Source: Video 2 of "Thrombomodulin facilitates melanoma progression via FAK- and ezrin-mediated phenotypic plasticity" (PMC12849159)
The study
The authors raise, lower or mutate thrombomodulin (TM), a transmembrane glycoprotein, in human melanoma cell lines and test adhesion, migration and behaviour on Matrigel, a basement-membrane gel used to assay vessel-like network formation by tumour cells.

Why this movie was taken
It compares four versions of A2058 cells, a line lacking its own TM, after plating on Matrigel. Panels: GFP (top left), vector control; TMG (bottom left), GFP-tagged full-length TM; TM3A (top right), TM with its cytoplasmic ezrin-binding motif mutated (RKK to AAA); TM-LeD (bottom right), TM without its lectin-like domain. This is the bright-field channel in greyscale, with no fluorescent marker shown. Each panel has its own clock (h:min:s.ms), starting at zero; the last frames read about 1 h 20 min (1 h 16 min for TMG). The file has about 21 distinct images, so roughly 4 min apart (inferred). Scale bars 75 µm; the one in the TM3A panel is hard to read.

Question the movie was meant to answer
Do cell shape, protrusions and contacts between cells on Matrigel differ with the form of TM expressed, and how do they change over time?

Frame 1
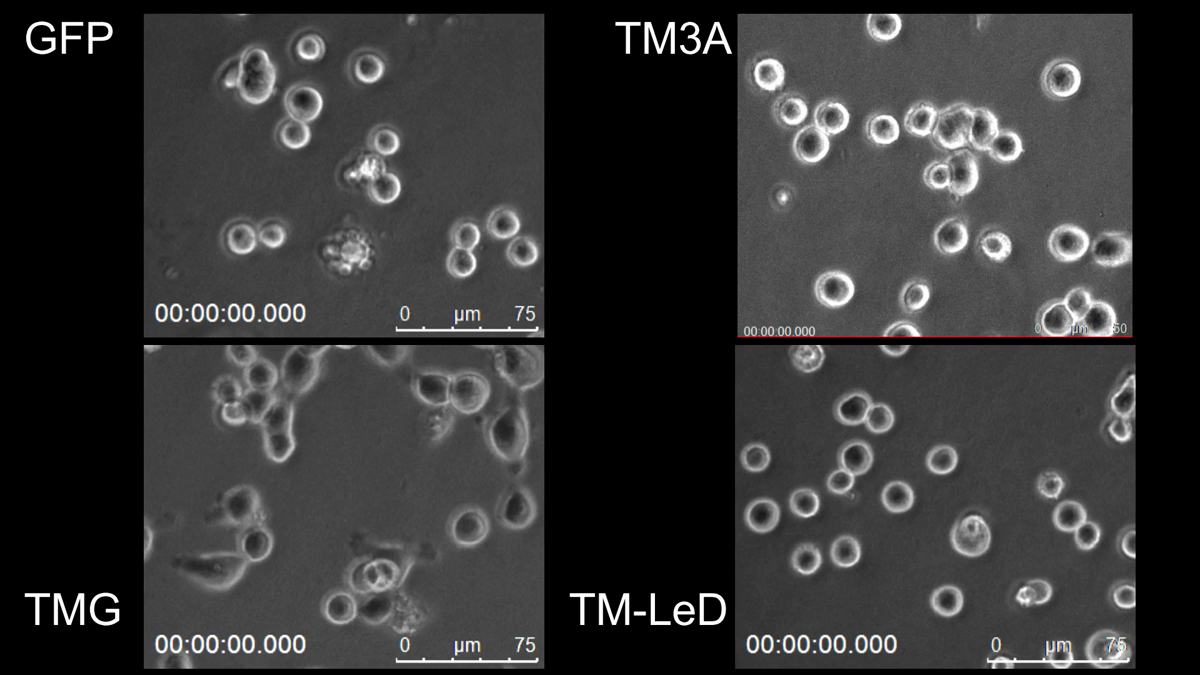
These human melanoma cells have been plated on Matrigel, a laminin- and collagen IV-rich gel. Cells that land on it normally bind through integrins, then use actin to push out protrusions, flatten, pull on the gel and find neighbours, the first steps toward cords. Thrombomodulin could feed into this at both ends. In other work its lectin-like domain has been tied to cell-cell adhesion and fibronectin binding, while its cytoplasmic RKK motif binds ezrin, which links membrane to cortical actin [PMC5356543]. A2058 lacks its own TM, so the four lines test what full-length TM adds and which end is needed.

At clock zero, GFP, TM3A and TM-LeD cells are mostly still spheres with bright phase halos, so they are barely spread and their cortex is under even tension. Many already touch in pairs or small clumps, but rounded contacts may simply reflect settling together. A few blebbed, granular cells, clearest in GFP, are probably dying.

The TMG field is already different: several cells are flatter, with weaker halos, one draws out a tapered end, and others sit in short chains with broad contacts. In the parallel tag recording of this field, however, TM level does not track shape: the brightest cells are round, and a broad oval edge cell shows no detectable tag. The head start may therefore reflect TM, TM-bearing neighbours or more time since plating.

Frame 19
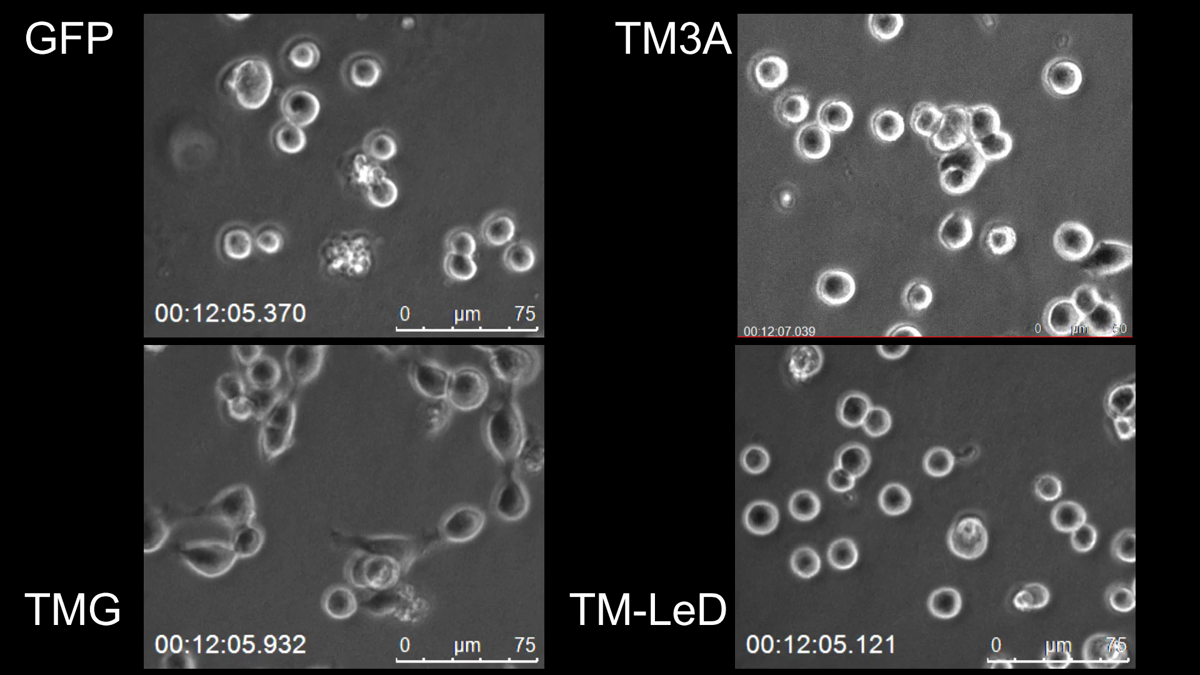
In the TMG field, cells turn contacts into drawn-out links, while the other lines mostly stay round. A cell that was round and isolated becomes oval within about 12 min and meets a thin process from the spread cell of the central clump. That process carries TM, whereas the oval cell shows very little tag. Two neighbours along the edge taper toward each other end to end; only the lower one carries detectable TM. A tagged chain cell narrows into a spindle. In the left-hand group, one cell flattens while its partner shortens its long tail and broadens against it. Actin protrusion followed by actomyosin pulling would produce these shapes, but a cell's own TM does not seem to be required for all of them.

TM3A cells are not inert: the lower pair overlaps and draws up against the main cluster. One edge cell in that field sharpens into a taper, but it has no detectable tag, so its spreading says nothing about TM3A. Most single cells remain spherical.

GFP and TM-LeD cells change less. A GFP clump draws in a side lobe and rounds up, and most touching pairs keep narrow, rounded junctions, as if adhering without spreading. This fits a need for the lectin-like domain, but unequal time since plating remains possible.

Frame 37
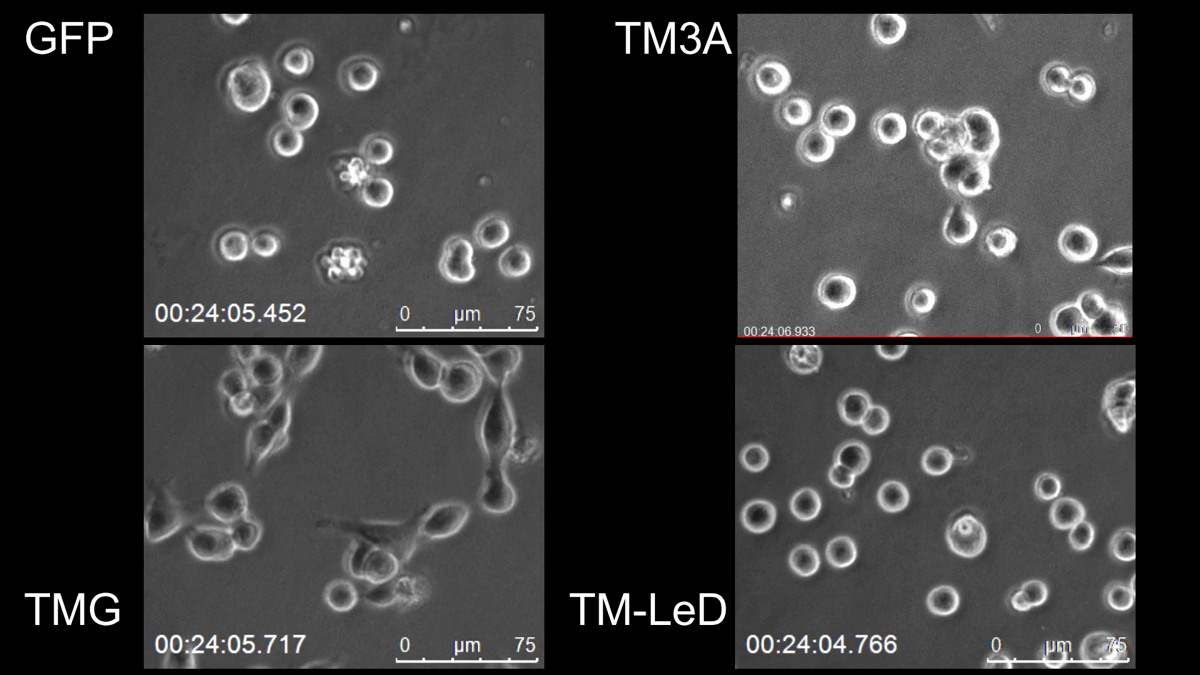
In the TMG field, cells now draw out along chains as well as between pairs. The two edge cells that tapered toward each other share a broad, continuous neck, and the upper one, which has no detectable tag, has stretched into a spindle. The weakly tagged oval cell lengthens as its thin link to the central clump becomes a thicker bridge. Cells with little or no visible TM can therefore elongate here, perhaps pulled by TM-bearing neighbours. In the left-hand group, however, cells pull in their tapered ends and round up against one another, so contraction there probably outweighs grip on the gel.

TM3A cells still compact: the main cluster's right side gains a smoother shared outline, and the strongly tagged cell below draws a point toward it. Between about 20 and 24 min, one round cell in this field becomes two smaller touching cells, most likely cytokinesis, so its roundness may have been mitotic. It has no detectable tag, so the division does not report on TM3A.

One GFP pair now broadens its junction, so close cell-cell contact does not strictly require TM. A TM-LeD edge clump also tightens, weakening my suggestion that contact broadening needs the lectin-like domain. Most single GFP and TM-LeD cells remain round.

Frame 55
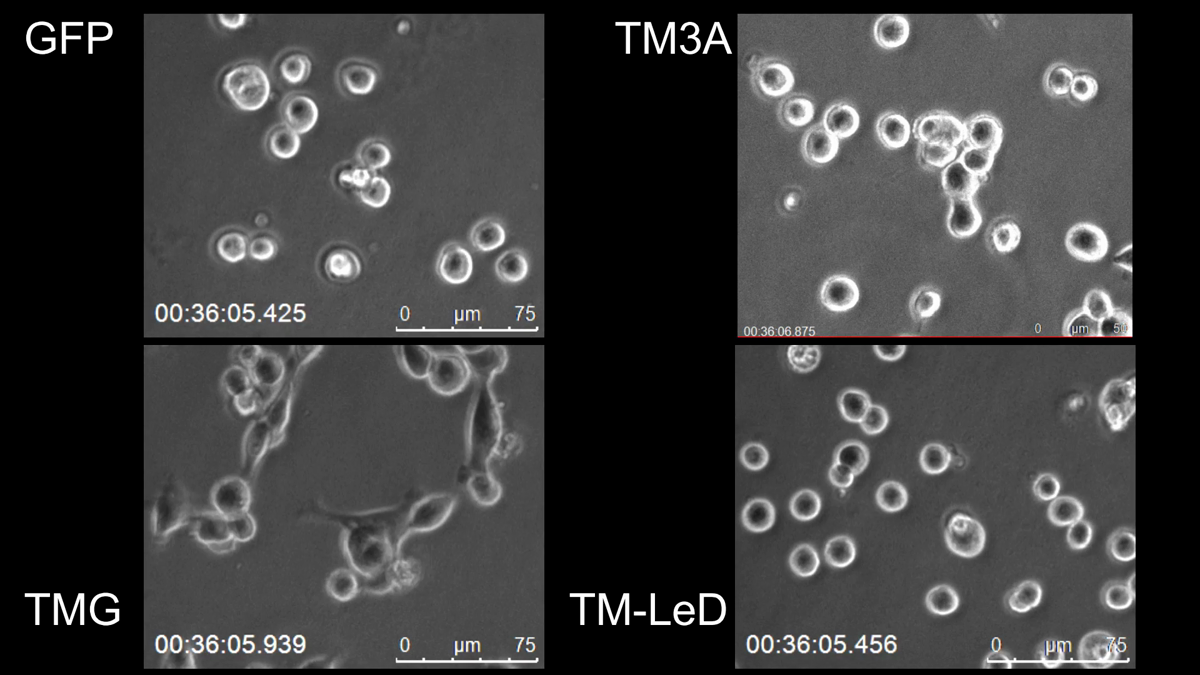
The TM3A cells turn part of their cluster from a clump into a file, which shows that cells bearing thrombomodulin without its ezrin-binding motif can still link. The strongly tagged cell below the cluster reaches it with its pointed end by about 28 min, and the tip then widens into a broad neck against a weakly tagged partner. Meanwhile the two overlapping cells above slide apart, one moving up beside the right-hand cell. Contact tension probably drives this, since the cells stay thick and halo-rimmed, with little flattening onto the gel.

Full-length TM cells couple linkage to spreading: the tagged upper-left spindles lengthen toward the left-hand group, and the central clump flattens against its anchored neighbour. The lower edge cell rounds up while staying attached, so some links probably shorten too.

The GFP pair becomes one rounded outline by about 32 min. It began as two cells with different GFP levels, and those levels even out as the outlines merge, while nearby single cells hold steady. Their cytoplasms may have mixed, by fusion or by regression of an unfinished division, though overlap is possible; either way, close union occurs without TM. A blebbed GFP cell condenses but keeps its GFP, consistent with early death before its membrane leaks. One TM-LeD pair compacts, but most cells stay spherical.

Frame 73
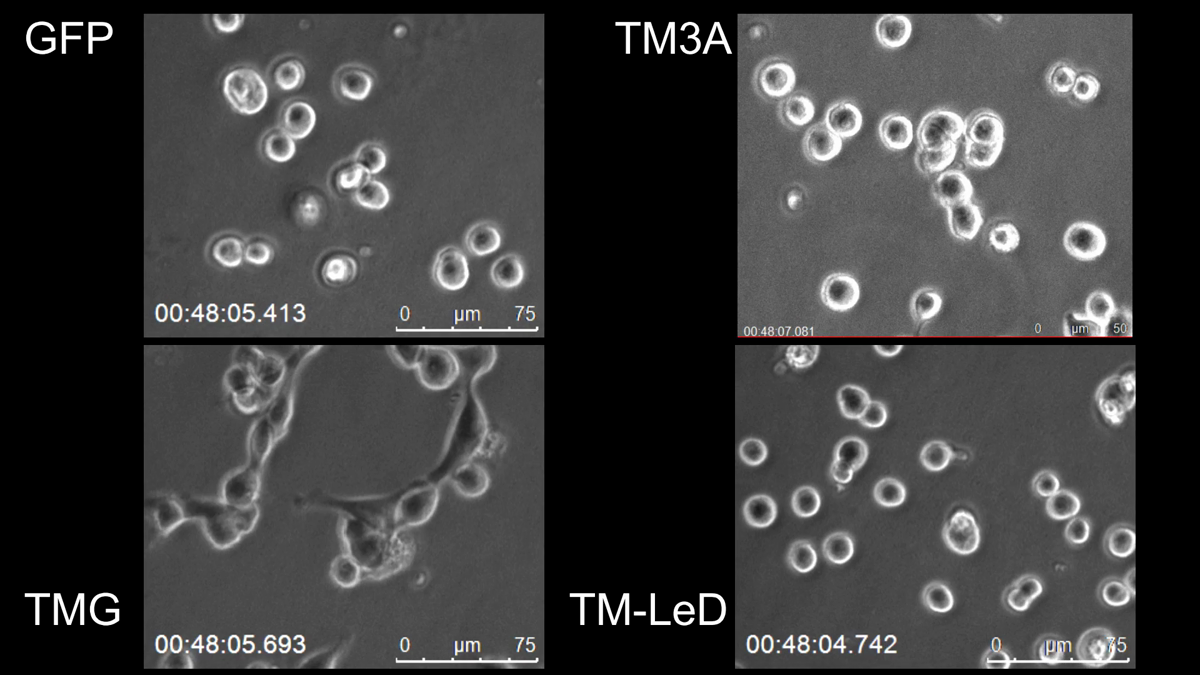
Chains in the TMG field now join into a longer network, the first cord-like outcome here. The upper-left spindles, which carry full-length TM, reach the left-hand group by about 44 min; its cells draw together and share a smoother outline, making one continuous file. On the other side, the long edge spindle tapers down to the oval cell beside the central clump, bridging those groups around cell-free gel. This spindle has no detectable tag and the oval cell very little, but a TM-bearing process from the clump lies along that cell, at the junction. Network links here therefore mix cells with and without visible TM. The rounded, tagged cell once at the spindle's tip now sits alongside. Protrusions probably make first contact, then actomyosin tension straightens the links.

TM3A contacts look less durable: the two-cell file separates from the right-hand pair by 44 min, keeping at most narrow contact with the cluster, while its own neck shortens and the remaining cells compact into pairs. Weaker membrane-cortex coupling could favour local clumping over chain extension, though this is one cluster. One lone tagged cell does keep a thin tail.

GFP and TM-LeD cells stay mostly spherical; one TM-LeD doublet becomes more clearly bilobed, so contact there is not steadily broadening.

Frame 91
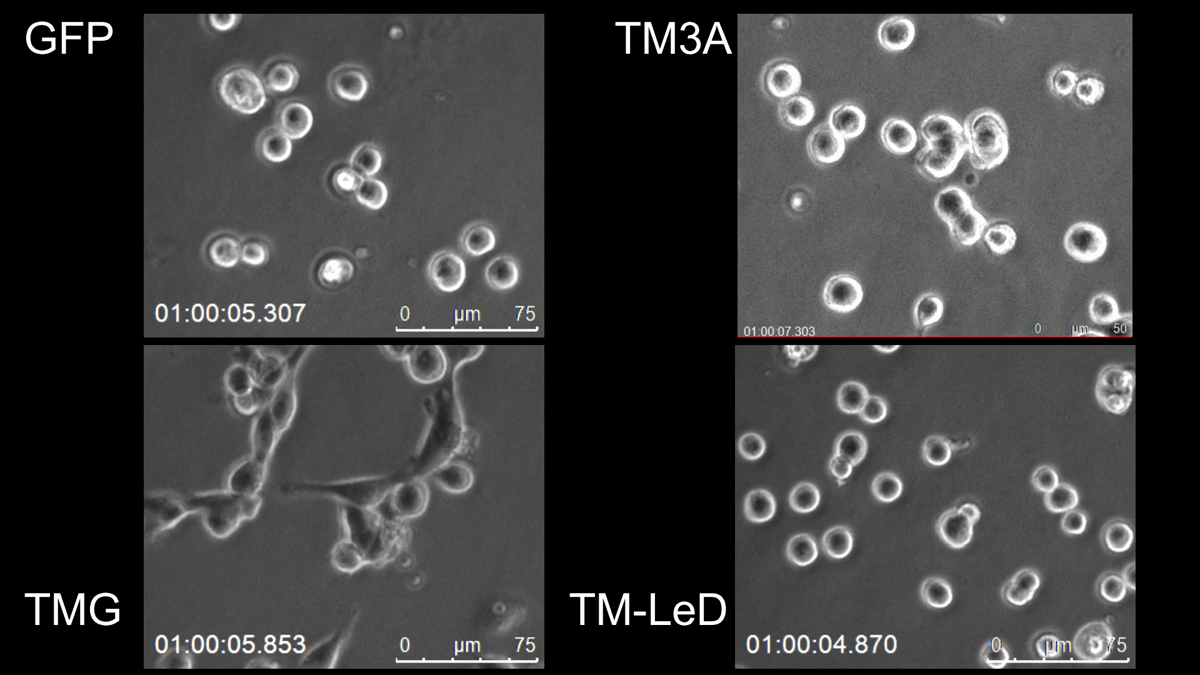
Full-length TM cells close the gap between the two chain systems from both sides. In TMG, the long process from the central clump advances toward the left-hand chain, cutting the gap in phase contrast from about 23 to 13 µm. A tagged chain cell also pushes out a lamella, too thin to stand out in phase; in the tag recording the two signals converge at 56 min and look continuous by 60 min. At its other end the same clump cell sends a tagged tip across the oval cell toward the base of the untagged long spindle. One cell is thus reaching for both chains, presumably by actin protrusion. The oval cell rounds up beneath this tip, so it looks less like the bridge. The spindle's upper neck thins, then its body broadens and ruffles along one side. The left-hand chain's spindles shorten and thicken, consistent with actomyosin contraction.

TM3A cells again favour compaction: the right-hand pair shares one smooth oval outline, while the two-cell file shortens, clears the cluster and meets a small round neighbour.

GFP cells stay round, and both condensed, probably dying cells remain in place. A large TM-LeD body that seemed to be one cell separates into a larger and a smaller one with different tag levels, so a cell is probably sliding off its partner, not spreading.

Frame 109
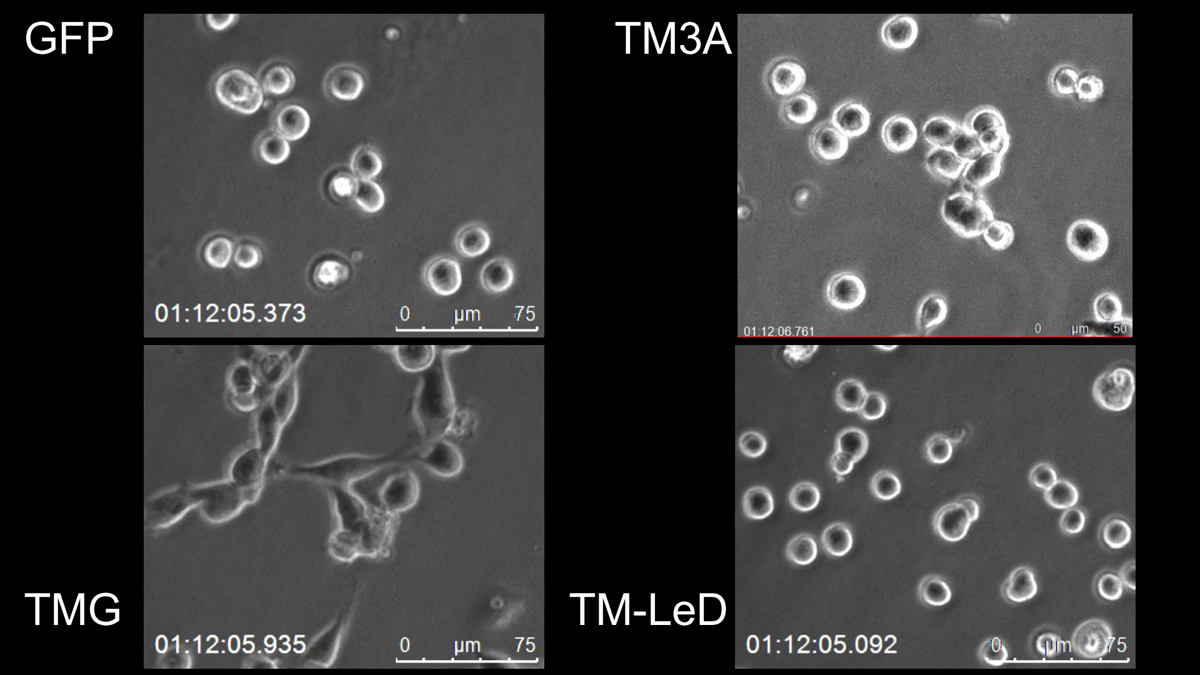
A full-length TM cell now spans the two chain systems. In TMG, phase contrast shows the process from the central clump narrowing the last gap by about 01:04 and lying against the left-hand chain by 01:08; the contact holds at 01:12. At its other end the same cell's tagged tip, still short of the opposite edge cell at 01:04, meets it by 01:08–01:12, and the edge cell tapers into the contact. The cell is drawn out between the two, and its thin sheet at the left-hand chain narrows into a straighter cable. The linked cells border cell-free gel, resembling part of a network mesh. Protrusion probably made both contacts and actomyosin tension straightened the link. The untagged long spindle moves its thick body toward its upper end and draws in its lower end, so the TM-bearing bridge takes over there.

The smooth TM3A oval opens into overlapping cells: one slides out below by 01:08, and the cluster approaches the compact two-cell file again, with a small round body between them. TM3A contacts are therefore motile and can re-form, still without long cords.

GFP cells barely change. Two TM-LeD doublets press together more compactly without spreading, so loss of the lectin-like domain does not abolish contact.

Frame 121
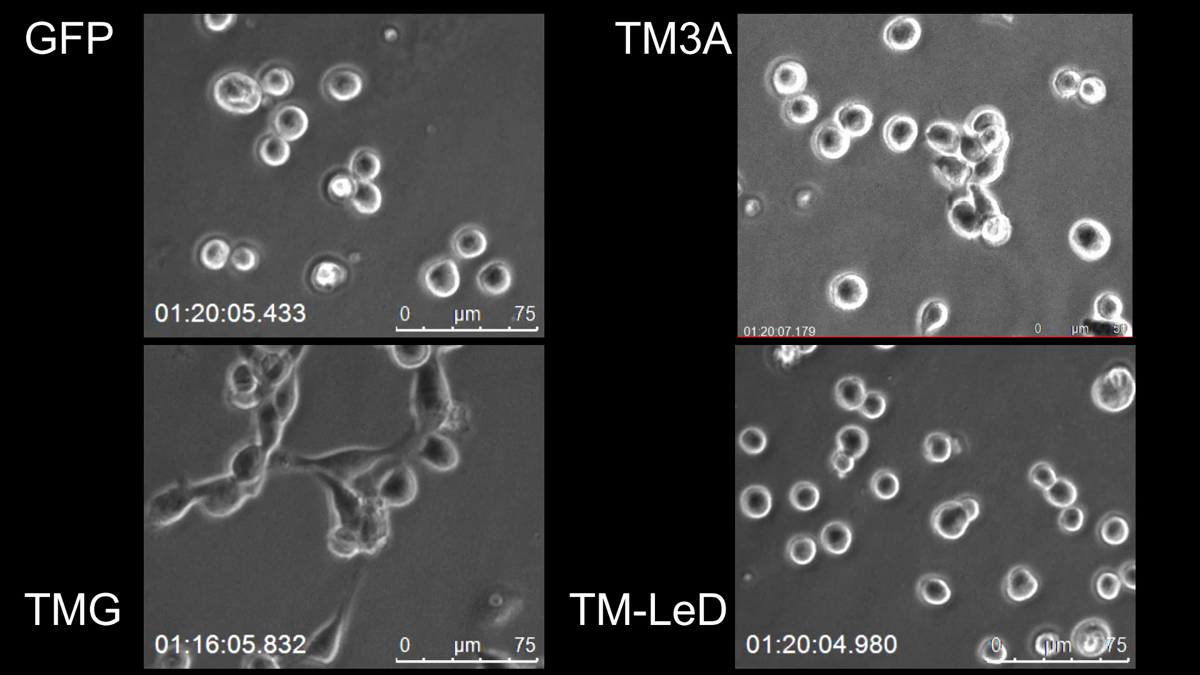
The full-length TM bridge persists and thickens, so the contact is more than a brief touch, although its load is not reported here. TMG's clock stops at 01:16, covering only about 4 min, yet the bridging cell broadens beside the central clump, whose upright neck meets it in a three-way junction. The edge cell becomes less tapered, but its tagged outline still touches the bridging cell, which also reaches toward the long spindle's lower end. The bridge may therefore be held by several neighbours at that side. A tapered cell below, with no detectable tag, keeps a thin tip pointed toward the clump, so extension in this field is not limited to cells with visible TM.

TM3A cells reconnect too. By 01:16 a narrow cell rises from the compact file to the cluster, and the link persists at 01:20; a lower cluster cell loses part of its halo, probably beginning to flatten. TM3A also outlines contacts between cluster cells in the tag recording, so the mutant protein reaches cell borders. This link stays short.

GFP and TM-LeD cells remain mostly round, apart from a slight point on one GFP cell. Cord-like linking is strongest in the TMG field, with TM3A intermediate, but untagged cells in the network, one field per line and uncertain plating times limit the comparison.

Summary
Cells on Matrigel build cords by gripping the gel, extending actin-based protrusions to neighbours and pulling on the contacts. The full-length TM field (TMG) does this most fully. Some cells are already flattened or tapered at clock zero. By 24 min neighbours share necks and spindles, and by 44–48 min spindles and the left-hand group form a continuous file. A TM-bearing cell from the central clump then reaches both chain systems: tag signals join on the left by about 60 min, phase contrast shows the link by 01:08, and its other end meets an edge cell by 01:08–01:12. The bridge holds at 01:16. Some TMG cells also round up. The parallel tag recording shows a mixed field: the long edge spindle and a tapered lower cell have no detectable TM tag.

TM3A cells touch, separate and reconnect. Their file leaves the cluster by 44 min, then a short, narrow cell rejoins it by 01:16–01:20. GFP and TM-LeD cells remain mostly spherical, with compact doublets or clumps. TM may help couple contact to spreading, but ezrin, other adhesion molecules and force were not visible here.

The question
Partly. Shape and contacts clearly differ between these fields. The TMG field elongates and joins into cords (24, 48, 60 and 76 min), TM3A cells form changing clumps and one short late link (48, 60 and 80 min), and GFP and TM-LeD cells stay mostly round. This is compatible with roles for the lectin-like domain and the ezrin-binding motif in cord-like linking, but neither is strictly needed for contact. The difference cannot be assigned to each cell's own TM. Untagged cells elongate in the TMG field, whereas most untagged cells in the TM3A field stay round, so neighbours, gel conditions or time since plating may matter. TMG's lead at clock zero, variable expression, differing local density and one field per line prevent a firm causal answer.

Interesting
1. Cells without visible TM become long spindles or tapers in the TMG field. TM-bearing neighbours may pull on them or condition the gel, the tag may be below detection, or the whole field may simply be further along (moderate confidence in the pattern, low in its cause). Mix known TM-positive and TM-negative cells labelled differently, plated together, and score each type's shape by its neighbours.

2. Two touching GFP cells with different GFP levels become one rounded body by 32 min as their levels even out, while neighbours stay steady. Fusion, a failed division or overlap could explain it (moderate confidence in the change, low in its cause). Use membrane and nuclear dyes with confocal stacks, and photobleach one half to test whether cytoplasm is shared.

3. The main TMG bridge closes from both sides: a chain cell extends a thin, TM-bearing lamella toward the incoming process before they meet. Gel strain or a soluble cue may guide them, but chance is possible (moderate-to-low confidence). Track gel-embedded beads, inhibit myosin II, and compare protrusion angles with random ones.

